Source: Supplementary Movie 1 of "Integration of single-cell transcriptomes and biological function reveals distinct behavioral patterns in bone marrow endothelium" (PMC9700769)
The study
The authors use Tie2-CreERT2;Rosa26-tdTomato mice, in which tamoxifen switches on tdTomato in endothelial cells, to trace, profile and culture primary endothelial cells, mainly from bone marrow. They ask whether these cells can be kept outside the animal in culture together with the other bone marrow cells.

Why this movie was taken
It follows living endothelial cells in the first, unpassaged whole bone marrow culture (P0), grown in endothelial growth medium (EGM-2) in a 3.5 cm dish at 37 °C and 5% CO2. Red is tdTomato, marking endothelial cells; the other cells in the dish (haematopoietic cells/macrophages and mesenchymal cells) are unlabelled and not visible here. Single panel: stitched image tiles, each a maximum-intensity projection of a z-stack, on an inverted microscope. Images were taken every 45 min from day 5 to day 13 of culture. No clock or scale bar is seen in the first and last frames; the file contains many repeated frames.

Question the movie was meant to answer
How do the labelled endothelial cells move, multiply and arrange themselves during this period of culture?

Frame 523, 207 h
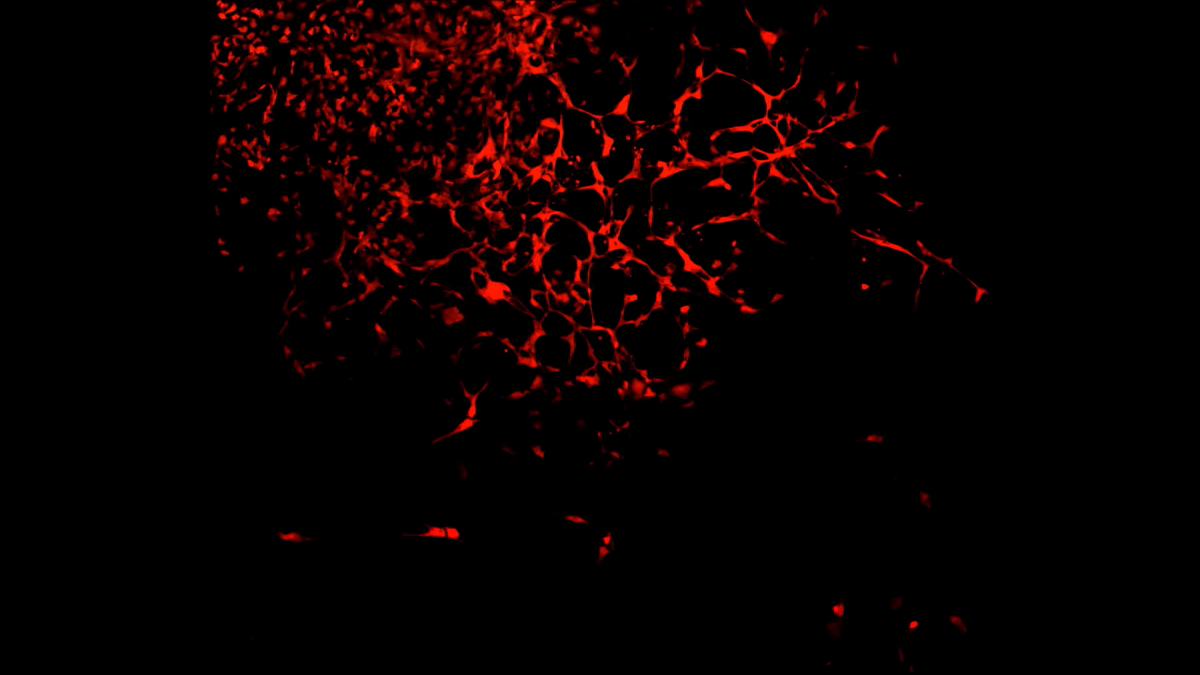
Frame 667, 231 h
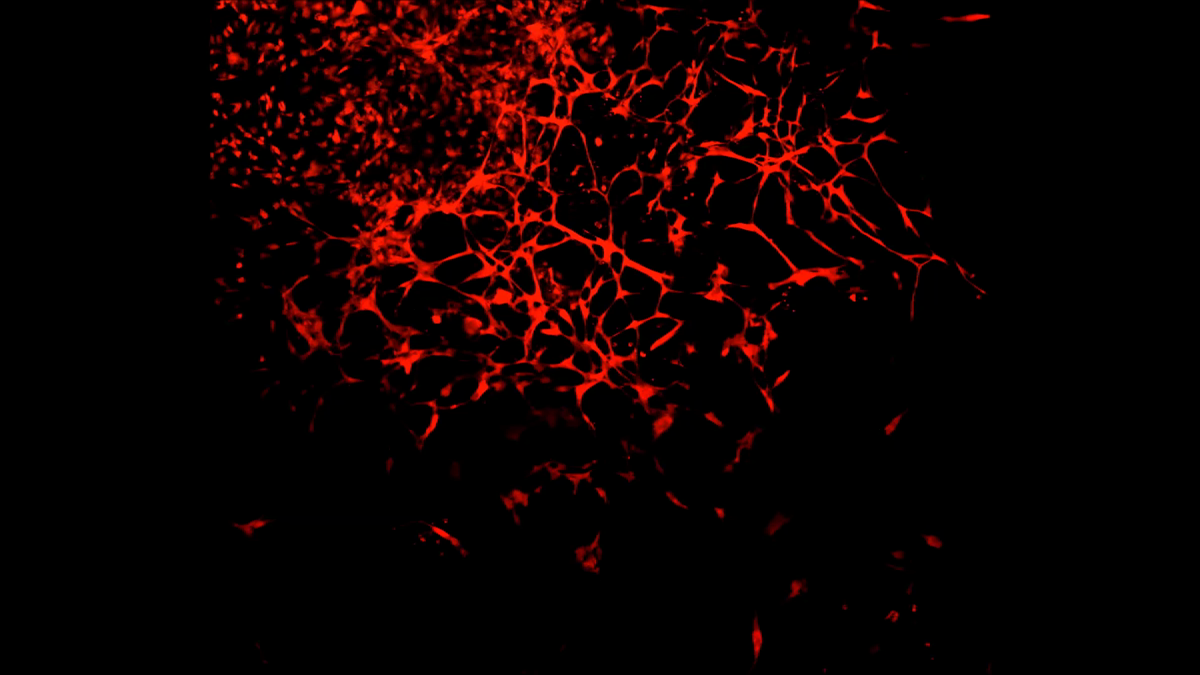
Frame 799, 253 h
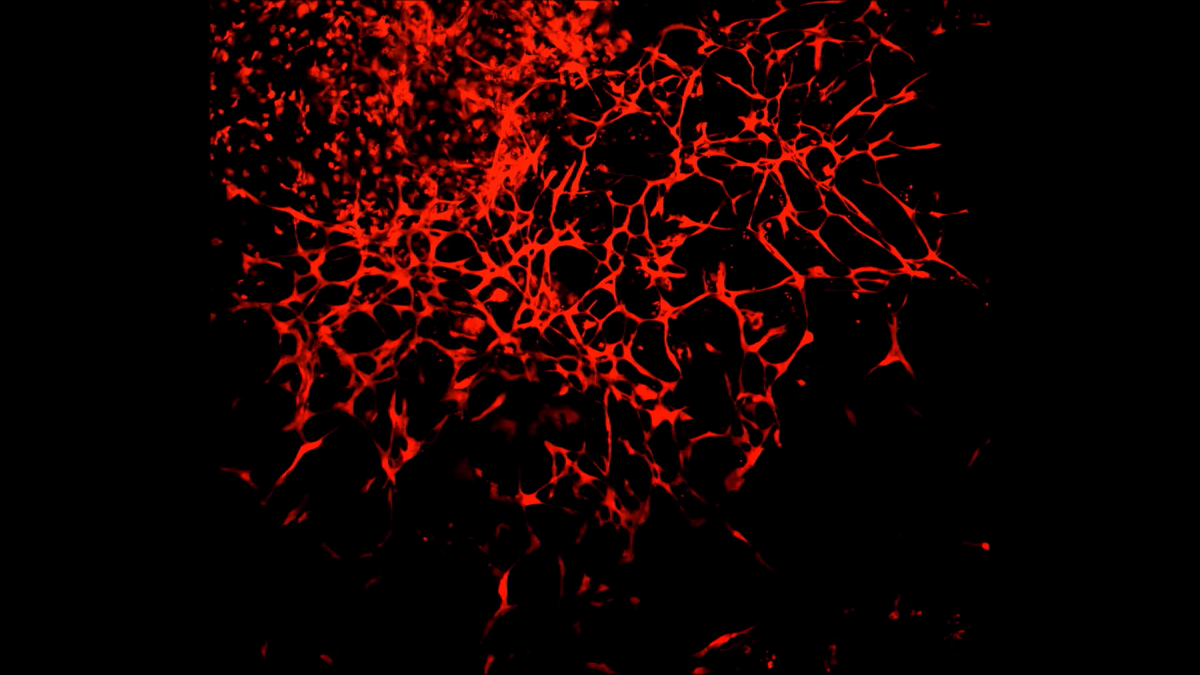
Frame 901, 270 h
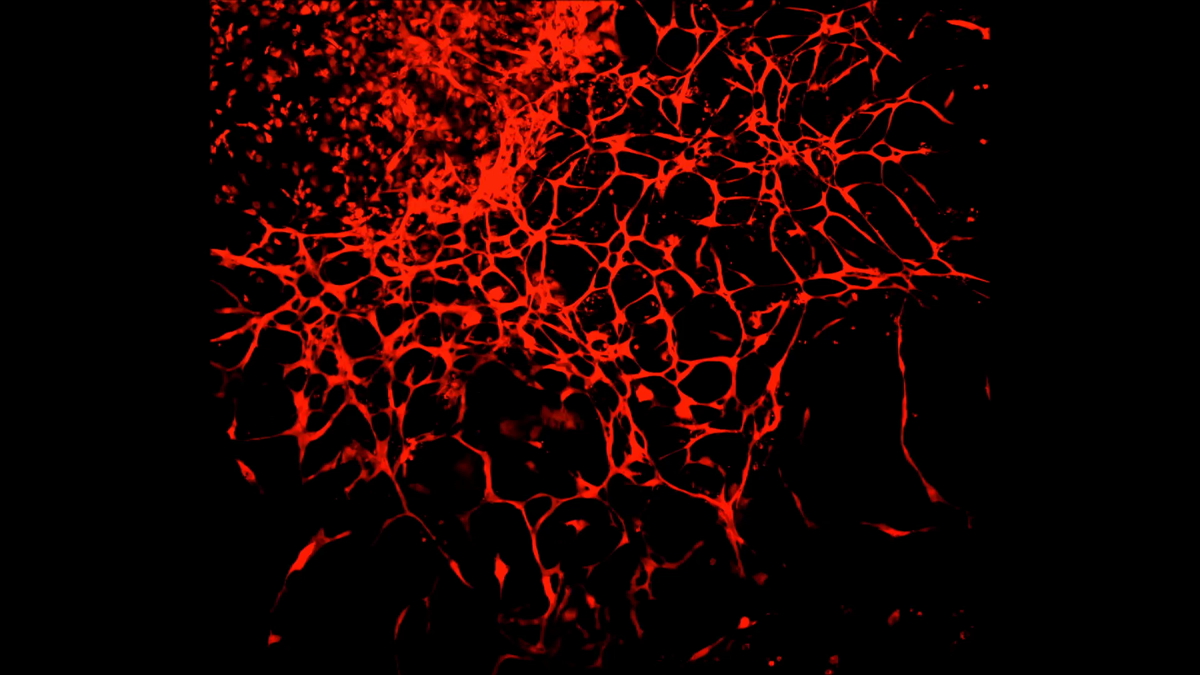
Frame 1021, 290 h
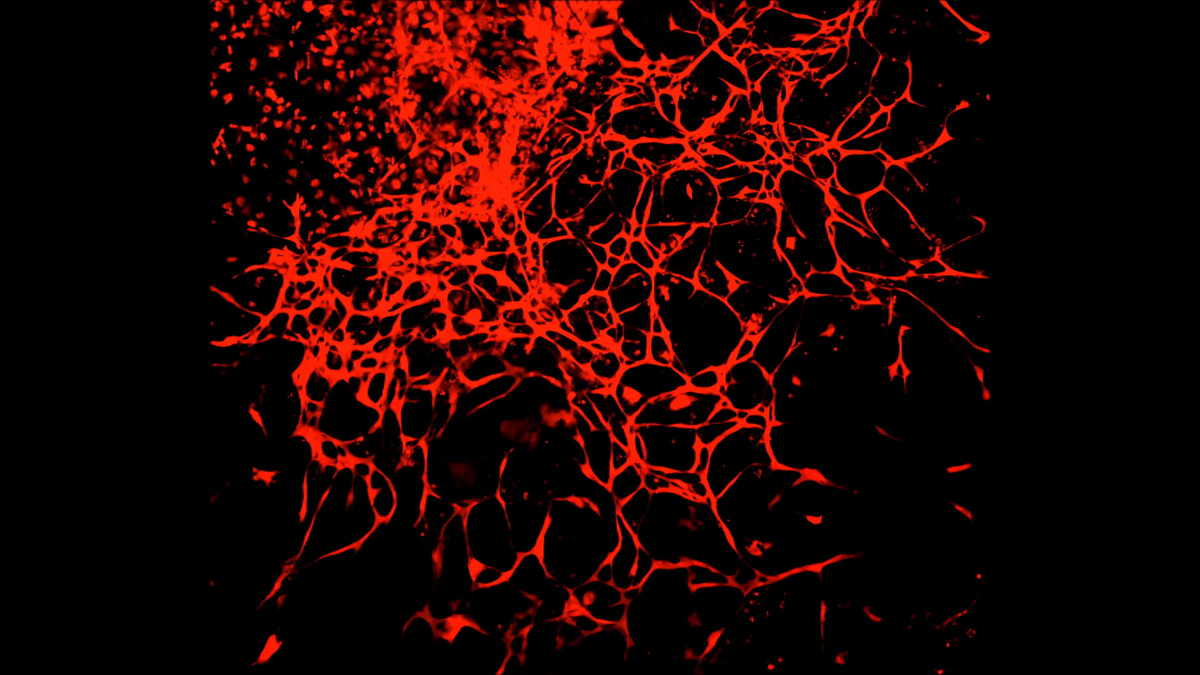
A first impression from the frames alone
One Tie2-lineage population multiplies to high density but does not build cords beside cells that do. Frames: from 207 to 312 h most interior cells of the loose group stay short and separate, although they are crowded and adjoin a dense mesh in the same dish and medium. Known: the authors' caption describes two endothelial populations that organise differently, so the split is not wholly new. Inference: low density and a missing shared growth factor cannot explain it. A stable difference in cell state is likely (endothelial subtype or another Tie2-Cre-labelled lineage), but different local stroma remains possible.

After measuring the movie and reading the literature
Two bone marrow vessel-cell types arrange themselves differently
In one dish of mouse bone marrow cells, one group of blood-vessel cells multiplies and then stays as short separate cells while its neighbours join into a mesh of cords, which is the split the source paper itself describes as colony-forming (arterial-like) and network-forming (sinusoidal-like) cells.

What is not tested comes first: the cells in this movie were never stained or replated, so who they are is inferred. What they do can be measured, in one loose group in one dish.

At the upper left, labelled endothelial cells spread as short, separate bodies; beside them, others extend, join and close into a mesh of cords. Crowding does not explain this. In equal windows with matched red coverage, all 4 loose windows are less connected than all 30 mesh windows; at the strictest threshold this holds for 28 of 29.

Two results go against the first reader. In the right half of the group, cords and saturated tissue pass through or over the cells: one object holds most of the signal in 60 and 43 of 106 late time points. Only the left half stays separate, in 106 and 105 of 106. And the multiplying comes before the cited frames: left-half counts rise from 12 at 120 h to about 83 at 192 h, then drift down to 68 at 312 h.

Movie 2 repeats the cord-free behaviour in the one colony it follows, which later closes into a sheet. The loose group here never closes, which is a mark against calling it a typical colony.

The source paper reports the split. It names network-forming and colony-forming marrow endothelial cells and cites Movies 1 and 2 for them. Both express VE-cadherin and CD31, and the tdTomato cells are CD45-negative, which argues against a blood-cell or mesenchymal identity. Emcn marks the networks, and the summary figure scores 2D networks plus for Emcn-positive and minus for Emcn-negative cells.

A difference in cell state is therefore likely, but cord-making is not a fixed capacity. On Matrigel, sorted Emcn-negative cells build cords and Emcn-positive cells do not. Once sorted and passaged, Emcn-positive cells make no network in the dish either. Surroundings clearly contribute, and this movie cannot separate them from cell type. The first reader's exact test, replating loose-group cells on the stroma under the mesh, was not found in what I read.

Small questions remain. Emcn is patchy along published cords, and short cells at one border give way to cords between 192 and 231 h. Some Emcn-low cells might join the mesh, but no cell was tracked doing so.

Verdict: the split is real and already the paper's central result. This check adds a density-matched measurement and a plateau in one group. Novelty is low.

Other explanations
1. Local stroma or macrophages alone decide: about 0.10. For: unlabelled cells are invisible here; added macrophages or mesenchymal cells change endothelial numbers; sorted Emcn-positive cells make no network at P1; Emcn-negative cells make cords on Matrigel. Against: the two structures are reported to differ in Emcn and Sca-1, and the sorted classes in transcriptome. Not testable in this movie.
2. Another Tie2-lineage cell type (blood or mesenchymal): about 0.05. Against: tdT+ cells are a CD45-negative gate, and both structures express VE-cadherin and CD31. For: this field was not stained.
3. Imaging artefact as cause of the split: about 0.03. Against: holds at thresholds 40 and 60 without exception and in 28 of 29 windows at 100; loose area only 0-3% full-scale pixels. For: projection and saturation do compromise the right half.
4. Lower density of the loose group: rejected by the coverage-matched test. Coverage is a proxy for density, not a cell count.

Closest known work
Nearest: PMC9700769 (source, opened). Same movie, same split, with markers, sorting and transcriptomes. Left as new: only the coverage-matched measurement and the plateau of one sparse group, neither a new biological claim.
PMC6015052 (opened, passages): arterial and sinusoidal marrow endothelium separated by Sca-1 and PDPN; arterial-labelled cells stay arterial in regeneration. Same: two stable compartments. Different: in vivo; no network or colony culture in the passages read.
PMC8091666 (opened, passages): CD31-selected mouse marrow endothelium forms a cobblestone layer and tubes on Matrigel. Same: sheet or tubes depending on substrate. Different: no two populations side by side.
PMC10077473 and PMC5154372: abstracts only, looser parallels.

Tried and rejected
- Low density as the cause: rejected by windows matched for coverage.
- Threshold dependence: thresholds 40 and 60 give no exceptions, threshold 100 gives one, mesh window (255,306). Three count-detector settings agree.
- Repeated frames: none within the 45-min series.
- Continued multiplication after 207 h in the left half: not found.
- "Separate throughout" for the right half: not upheld.
- Conversion of loose cells into cords: looked at, not resolved, no tracks.
- Absolute density comparison with Movie 2: not used, as Movie 1 has no scale bar.
- Movie 2 as a separation test at high coverage: uninformative, because a closing sheet also merges into one object.

